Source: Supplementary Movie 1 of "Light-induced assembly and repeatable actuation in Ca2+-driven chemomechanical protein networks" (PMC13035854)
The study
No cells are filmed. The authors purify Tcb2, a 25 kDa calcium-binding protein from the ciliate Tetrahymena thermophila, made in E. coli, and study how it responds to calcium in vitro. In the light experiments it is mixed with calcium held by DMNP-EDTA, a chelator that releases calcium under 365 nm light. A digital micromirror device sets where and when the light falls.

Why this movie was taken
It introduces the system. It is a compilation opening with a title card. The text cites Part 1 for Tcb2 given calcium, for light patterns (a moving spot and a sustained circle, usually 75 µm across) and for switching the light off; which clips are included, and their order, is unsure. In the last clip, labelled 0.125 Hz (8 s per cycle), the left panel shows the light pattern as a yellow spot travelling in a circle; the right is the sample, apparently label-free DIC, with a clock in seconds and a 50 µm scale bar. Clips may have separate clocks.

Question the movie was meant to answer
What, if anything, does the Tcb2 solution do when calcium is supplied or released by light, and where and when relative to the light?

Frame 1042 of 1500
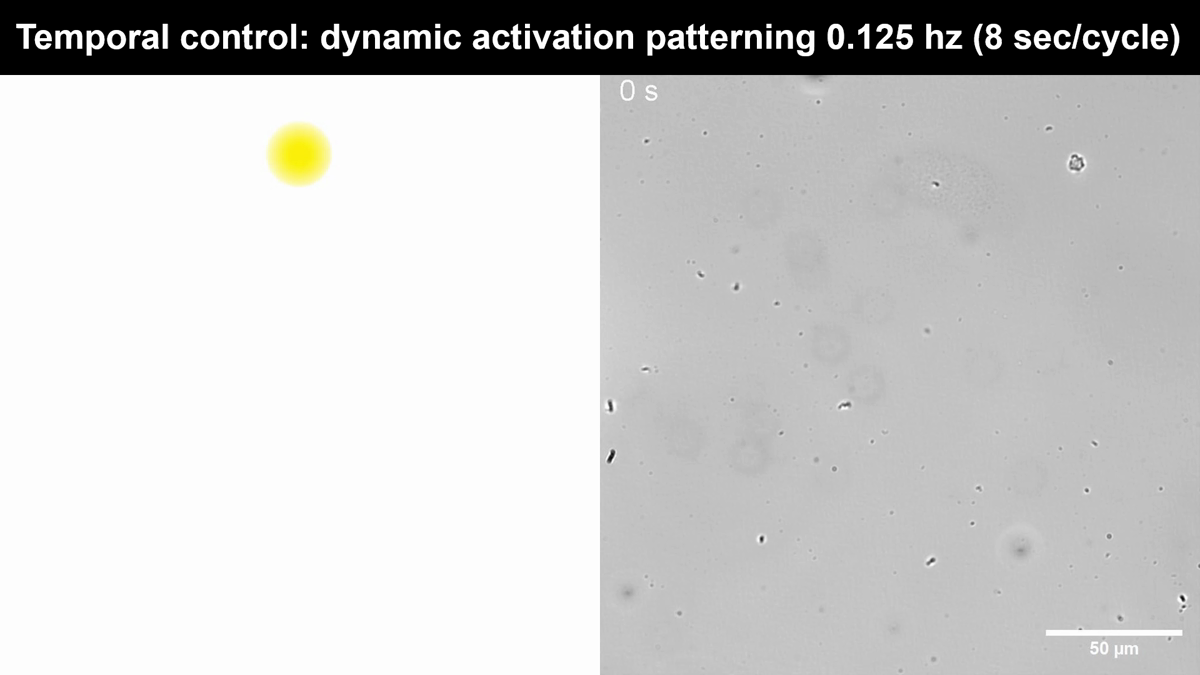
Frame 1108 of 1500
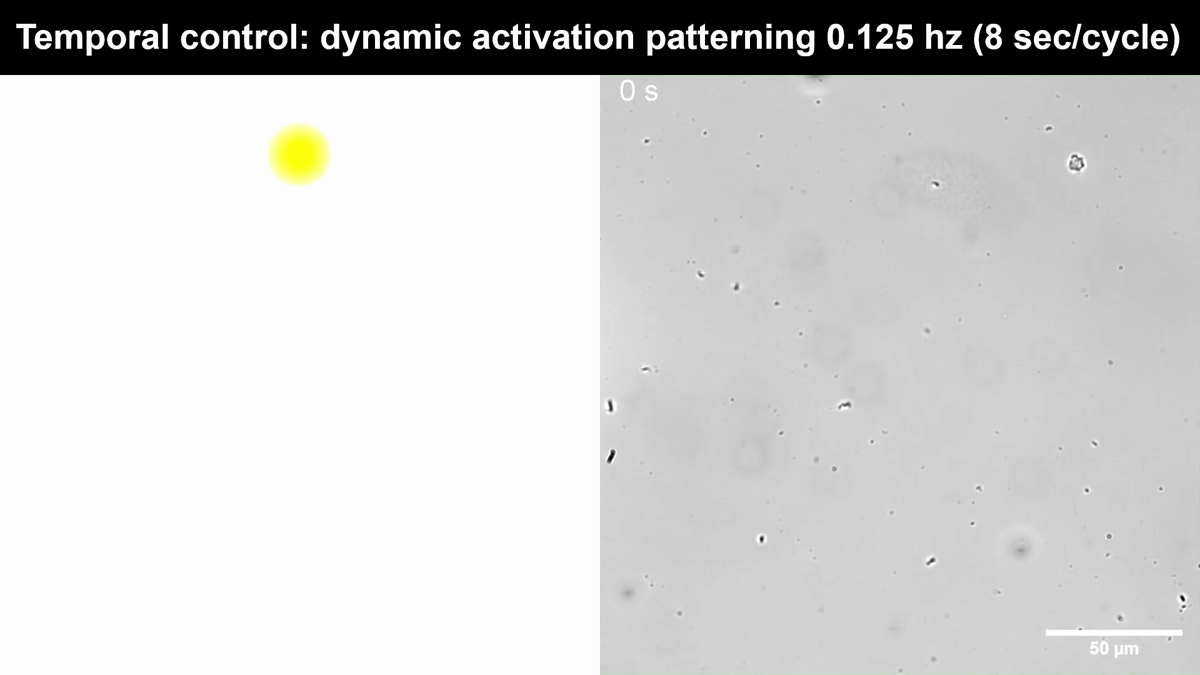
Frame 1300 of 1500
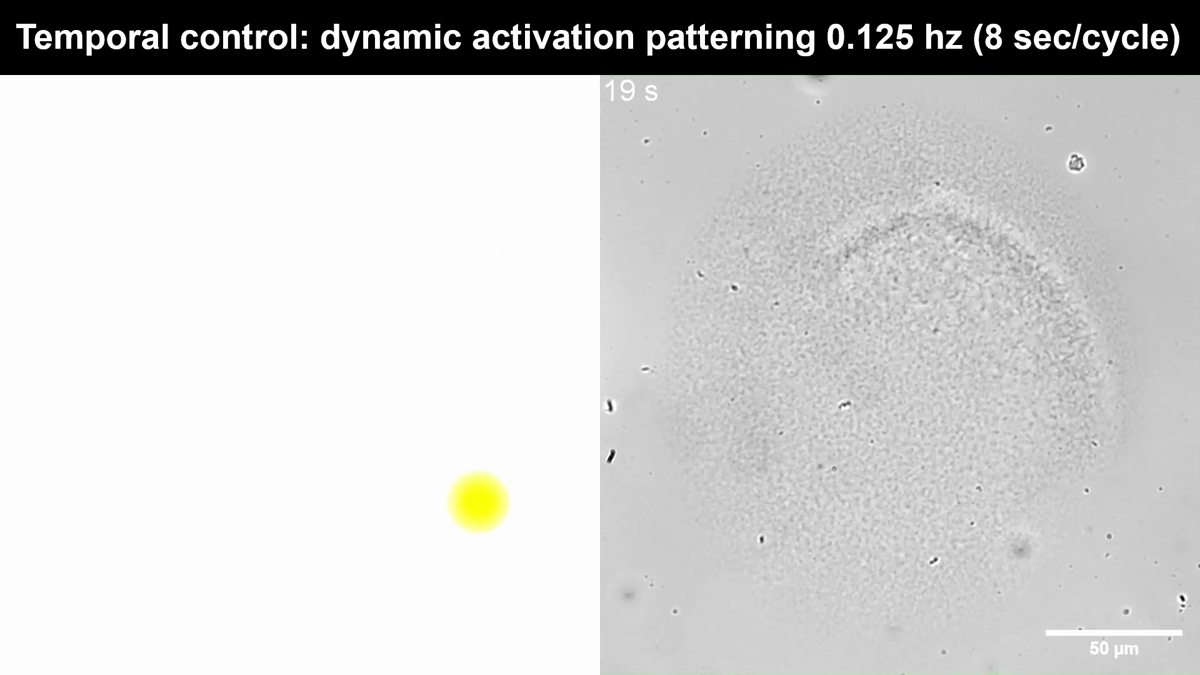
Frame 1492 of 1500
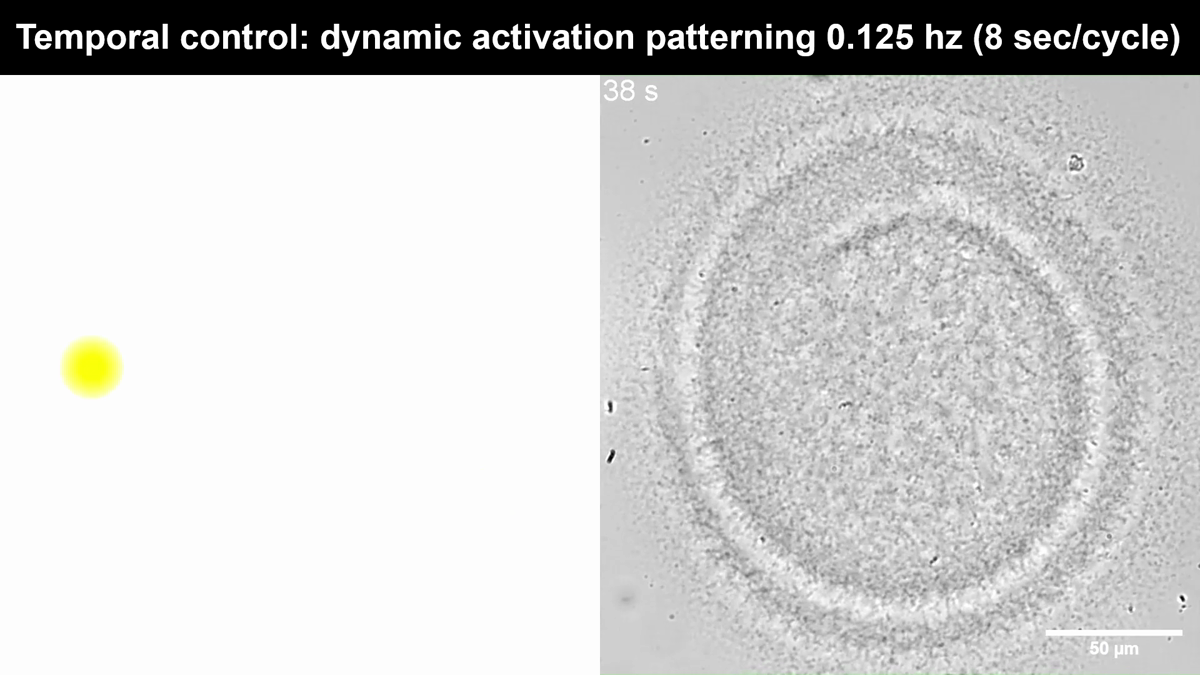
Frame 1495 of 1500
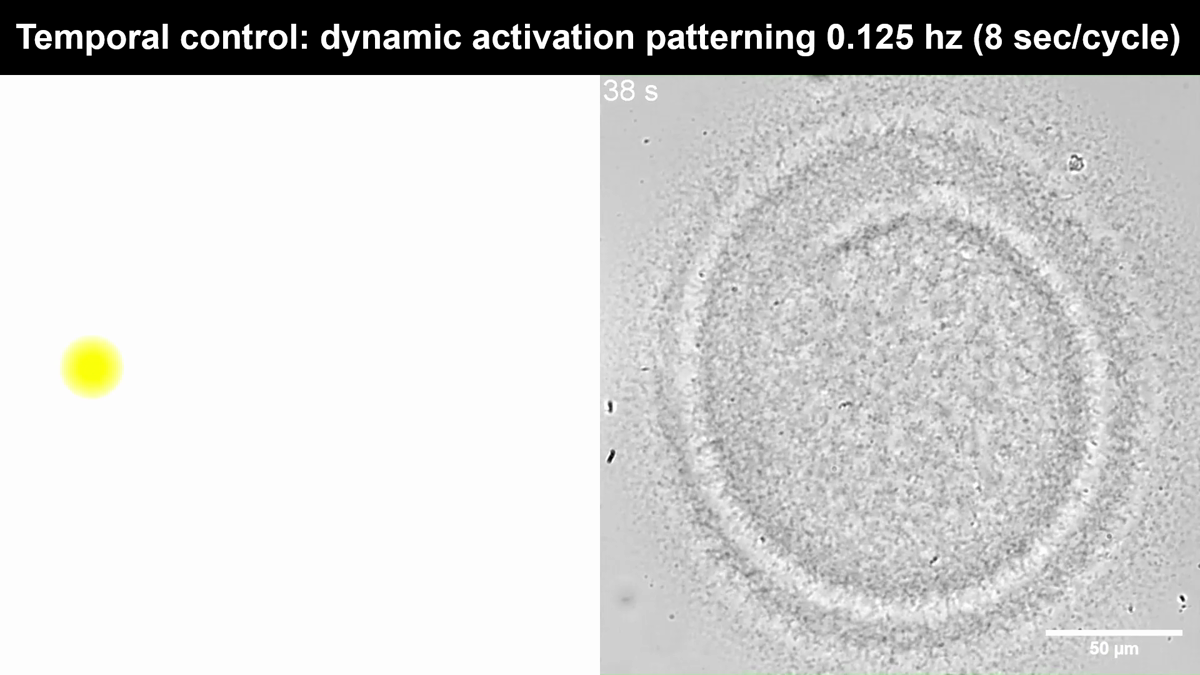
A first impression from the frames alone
Tcb2 switches from following the light to remembering it within about two laps of unchanged stimulation. Seen: first-lap mesh dissolves within about 1-2 s of the spot passing. Second-lap mesh outlasts the spot but its outer margin recedes 10-15 µm. After about 28 s the margin no longer recedes, although the displayed spot and 8 s period are unchanged. Established: photocleavage uses up DMNP-EDTA irreversibly. Inference: the local calcium buffer may run out, so the same dose crosses a holding threshold. Alternatively, the network itself could become harder to dissolve through added bonds or slow calcium release, which would be true material hysteresis.

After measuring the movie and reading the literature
Light-made protein mesh lasts longer each lap
In one movie clip, mesh made by a circling light spot fades within seconds on the first lap but is almost fully kept by the third, in all 8 directions measured; calcium build-up is the likeliest cause but was not imaged, and the authors already report the same change for pulsed light.

What is untested comes first: calcium was not imaged in this clip, the light is never switched off, and there is one such experiment. The cause is therefore inferred.

What is seen: a spot of light circles through a Tcb2 solution and leaves a calcium-triggered mesh. I measured DIC texture in eight sectors. In all 8 the mesh lasts longer as laps go by. On lap 1 it is faint, stays above half its peak for 1-3 s in seven sectors (5 s in the last), and is near background before the spot returns. On lap 2 it outlasts the spot, while its outer edge retreats by 10-28 µm in 6 of 8 sectors and by 1-3 µm in the other two. On lap 3, 93-100% of the texture is kept. The first reader's observation holds, with two corrections. It is not a switch: within lap 2, retention climbs around the ring from about 17% to about 90%. And it is not shown to be memory. The absence of late retreat is weakly tested, because most edges reach the limit of view and the file freezes small changes.

The climb occurs among sites with equal displayed passes, and peak texture differs little between its ends (4.5 and 5.1). Purely local counting of exposures would not predict that; a shared, diffusing pool would. The simplest reading is that photolysis consumes the chelator and leaves more free calcium. The SI text reports that twice the chelator prevents nucleation, and that modelled growth requires chelator loss. The centre, off the displayed path, also fills and stays, but it is being resupplied throughout, so this is only consistent.

Several findings go the other way. In Fig. 1g the simulated bound ring is complete at 20 s while simulated calcium covers only part of it. In Movie 2, after 100 s of light the edge retreats by about a sixth and the core then stays for some 200 s in the dark, although the authors hold that calcium has been recaptured. Both favour slow separation of Tcb2 from Tcb2. The rhodamine-2 clip cannot decide, as it bleaches and ends with the light. I give buffer exhaustion about 60% as the main cause, slow dissociation 25%.

The kind of behaviour is known. The source paper says that pulsed networks mostly dissolve in early cycles and then persist (Fig. 3). PMC12661445, on the same protein, reports transient networks after short pulses, sustained ones after longer pulses, and partial edge retreat. What is left is a gradient around one ring in one clip.

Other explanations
1. Slow Tcb2-Tcb2 dissociation (the authors' view), possibly helped by denser mesh. For: after 100 s of light the edge retreats 148->120-124 px, then core texture stays about 12 for 200 s; Fig. 1g and Fig. 2b simulations keep bound Tcb2 after calcium falls. Against as sole cause: lap-1 mesh vanishes in seconds. About 25% as main cause; likely a contributor in any case.
2. True material hysteresis (history hardens the mesh). For: the dark persistence above. Against: near-complete disassembly with retained reactivation after 500 s dark in another experiment; first-time mesh in centre and rim does not fade, though under continuing supply. About 8%.
3. Purely local exposure counting. Against: graded retention at equal displayed passes. Weakened by unknown real spot size and stray light. About 3%.
4. Display, codec or illumination artefact. The codec can hide small late changes but not make the lap-1 to lap-3 contrast; real light may differ from the drawn spot. About 4%.

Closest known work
PMC13035854 (source, opened): same transient-to-persistent change over repeated 1 s flashes at a fixed spot; no per-direction retention for the circling clip in what I read.
PMC12661445 (J Biol Chem 2025, opened, passages read), the nearest other paper: same protein and caged calcium. Pulses of 300-400 ms give transient networks, >500 ms sustained ones; after a 5 s pulse the boundary 'partially receded', leaving a stable network. It differs in using single pulses at a fixed spot.
PMC10775985 (malaria centrins) and PMC5816514 (elastin-like peptides): abstracts only, not opened; related assembly, no light dosing.
Left as new: only the graded retention around the ring within lap 2, one clip.

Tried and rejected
- Abrupt switch at a lap boundary: rejected; retention is graded within lap 2.
- Local exposure counting: disfavoured, not excluded, since the real spot size is unknown.
- Codec artefact: keyframe jumps found; remeasured on the last image of each second. The main effect survives; 'no late retreat' stays weak.
- Uneven illumination: should give a rise and fall around the ring, not a ramp; disfavoured by inspection, not by a fitted test.
- My first claim that centre and rim show prior assembly is unnecessary: withdrawn as proof, because calcium supply continues there.
- Rhodamine-2 clip as a calcium test: bleaching, no dark period.
- Pulsed clips are sampled about every 12 s against a 30 s cycle, so read as trends only.

